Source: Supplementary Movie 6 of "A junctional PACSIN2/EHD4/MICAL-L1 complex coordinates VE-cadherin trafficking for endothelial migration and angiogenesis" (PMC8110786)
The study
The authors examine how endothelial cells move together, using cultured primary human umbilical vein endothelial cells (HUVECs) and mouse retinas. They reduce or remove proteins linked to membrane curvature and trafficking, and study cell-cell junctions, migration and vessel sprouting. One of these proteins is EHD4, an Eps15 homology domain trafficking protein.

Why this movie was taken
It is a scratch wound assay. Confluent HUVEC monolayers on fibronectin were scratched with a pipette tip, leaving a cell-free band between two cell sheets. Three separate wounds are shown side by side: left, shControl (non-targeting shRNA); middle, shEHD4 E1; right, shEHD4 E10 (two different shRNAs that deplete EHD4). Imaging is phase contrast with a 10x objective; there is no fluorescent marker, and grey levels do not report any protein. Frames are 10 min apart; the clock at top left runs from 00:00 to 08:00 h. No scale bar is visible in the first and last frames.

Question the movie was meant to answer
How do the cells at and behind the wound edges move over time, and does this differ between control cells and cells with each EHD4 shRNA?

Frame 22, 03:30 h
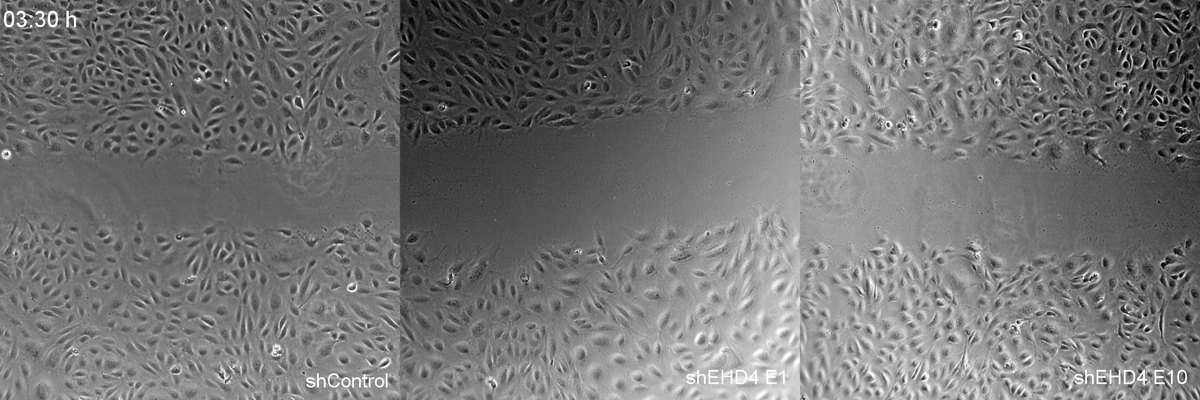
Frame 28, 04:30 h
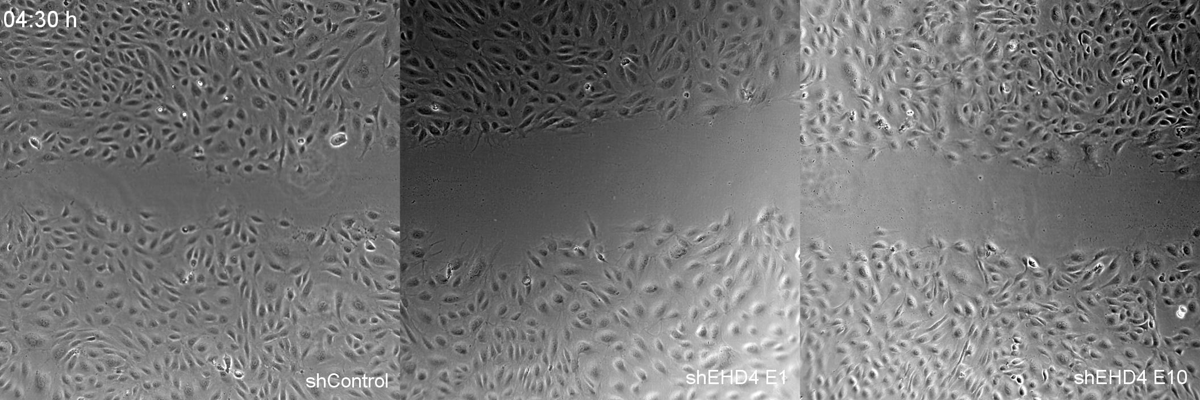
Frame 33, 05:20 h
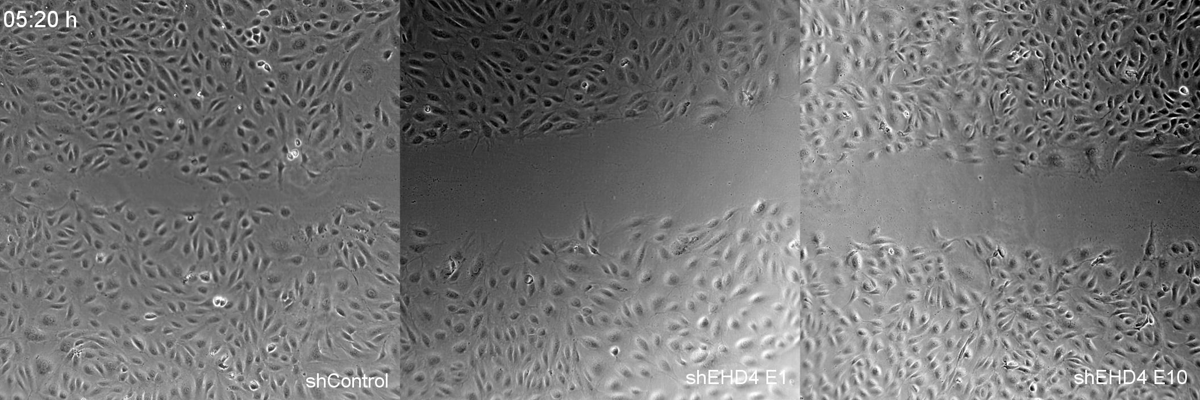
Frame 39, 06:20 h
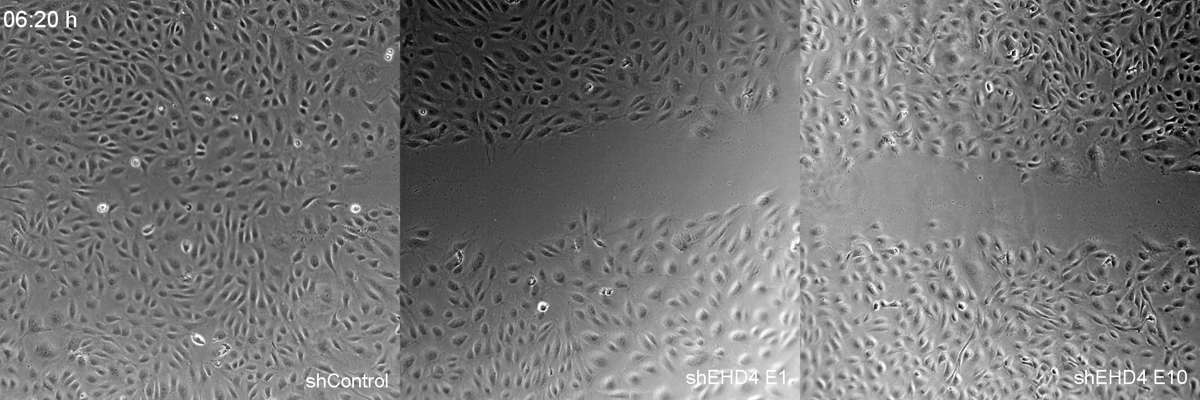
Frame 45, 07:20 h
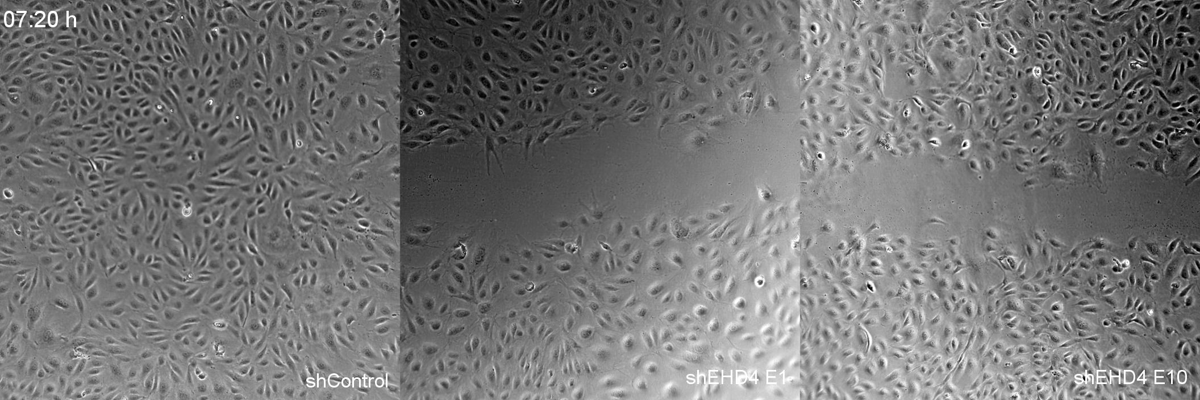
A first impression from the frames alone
Two EHD4 shRNAs give nearly the same slow front speed through apparently different cell behaviour. The frames and earlier measurements show both depleted gaps shrinking at a similar, nearly constant rate, to about half width at 08:00. shEHD4 E10 followers move nearly as far as control cells but with scattered headings. shEHD4 E1 cells are slower, sparser and more directed on the lower side. Inference: front speed may be limited by something common to both, such as the handover between leader and follower, while motility behind it varies with density, depletion level or off-target effects. It could also be coincidence between two unlike wounds.

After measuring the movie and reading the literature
Same slow wound closure, unequal cell speed behind
Two shRNAs against the trafficking protein EHD4 slow wound closure equally, but in this one movie cells in one wound crawl about a third more slowly than in the other; whether they also steer differently is not established.

After scratching, an endothelial sheet advances because its cells move and point at the gap. The reader proposed that two EHD4 shRNAs share a front speed but differ in the cell behaviour behind it. The limits come first: there is one wound per shRNA, no replicate movie is available, and the claimed difference in heading did not pass a test.

The gaps behave as described. E1 closes at 7.35 and E10 at 7.79 px/h, against 17.3 for control, roughly steadily, leaving 57% and 48% of the width at 8 h. The paper already plots equally slow closure for both shRNAs over 24 and 35 movies (Fig. 7b).

The difference in cell speed is real in these two wounds. At 4 h followers step 0.95 px per 10 min in E1 (161 cells) and 1.42 in E10 (189 cells), and an E1 block is slower than an E10 block in 132 of 144 pairs. It survives matched local spacing, known-shift and blur tests, and selective loss of fast tracks would only shrink it. E10 cells travel nearly as far as control for about 3 h; control then pulls ahead.

Heading is weaker evidence. At 4 h, 54 of 189 E10, 36 of 161 E1 and 22 of 158 control followers head away from the wound. E10 is always less directed than E1, but by 0.08 to 0.13 in mean cosine, which blocks cannot tell from chance (p 0.30 to 0.43). E1 is well directed on its lower side only (0.72, upper 0.42), and pooled over the first 5 h its heading is near control. Net drift to the wound does not differ detectably: 2.8 px/h in both at 4 h, against 6.7 in control.

Does a shared leader-follower step set the front? This movie cannot tell. The four depleted edges range from 1.8 to 5.4 px/h before frame 22, but only from 3.5 to 5.0 afterwards, so the cited frames do not exclude a common limit. Longer-lived junctions in shEHD4 cells (Fig. 6f, g) make it plausible, but they were measured in mixed shRNAs. No handover was measured here.

Two wounds of one target can differ anyway: the PACSIN2 shRNAs in Movie 1 differ in speed on one side and heading on the other. E1 leaves more EHD4 (about 15%) than E10 (about 9%), so its slowness is not a simple dose effect; clone, batch and well remain open. A related screen reports slow closure without polarity loss and disagreement between clones.

What remains new is small: equal closure in Movie 6 conceals unequal cell speed. Tracking the replicate movies, with rescue, would settle it.

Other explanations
(a) A common leader-follower limit on the front, as the reader inferred (about 20%). For: replicated equal closure; longer, longer-lived asymmetric junctions in shEHD4 (Fig. 6f, g, mixed shRNAs); the four depleted edges are fairly alike from frame 22 (3.5-5.0 px/h). Against: before frame 22 they range from 1.8 to 5.4 px/h, and from frame 22 edge rank matches follower drift rank (4 edges), which equally fits followers simply tracking the edge. No handover was measured.
(b) Coincidence of two unlike wells (about 20%). For: n = 1 each; edges differ within a wound; Movie 1 wounds of one target also differ. Against: the closure match itself is replicated in Fig. 7b.
(c) Density alone (about 3%): speed gap persists at matched spacing; local density hardly predicts speed (rho -0.10 to 0.13).
(d) Tracking or focus artefact (about 2%): checks.
Off-target effects cannot be separated. A simple dose effect is unlikely: the weaker knockdown is slower.

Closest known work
Nearest: PMC8110786 (opened; source): equal slow closure and shorter correlation length for both shRNAs. What is left as new: cell speed differs between the two shRNA wounds of its Movie 6. PMC13404086 (passages opened; HUVEC BAR-protein shRNA screen citing the source): BIN3 and endophilin-A2 knockdown slow closure without changing front-rear polarity; BIN1, FER and SNX9 affect both; ARHGAP17 shRNA clones disagree. Same: slow closure with or without polarity loss, and clone disagreement. Differs: other genes, Golgi polarity rather than speed. PMC5990758 (passages opened; MDCK): velocity rises with effective cell radius; the sparser E1 cells are slower, so this does not explain them. PMC6110746, PMC11023636 (search abstracts only): followers shape leaders; PIEZO1 and coordination. Searches for two older studies recalled from memory did not retrieve them; they remain untested leads.

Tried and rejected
Withdrawn from my first draft: (1) that E10 differs from E1 in heading (p 0.30-0.43); (2) that twofold edge asymmetry in E1 argues against a common limit, since it is mainly before frame 22; (3) that the PACSIN2 shRNAs form a matching pair, since they too differ by side. Rejected as causes of the speed gap: drift, repeated frames, contrast and blur, density, selective track loss. Control edge fits stop at frame 31; later control tracks are few. No measurement in micrometres.

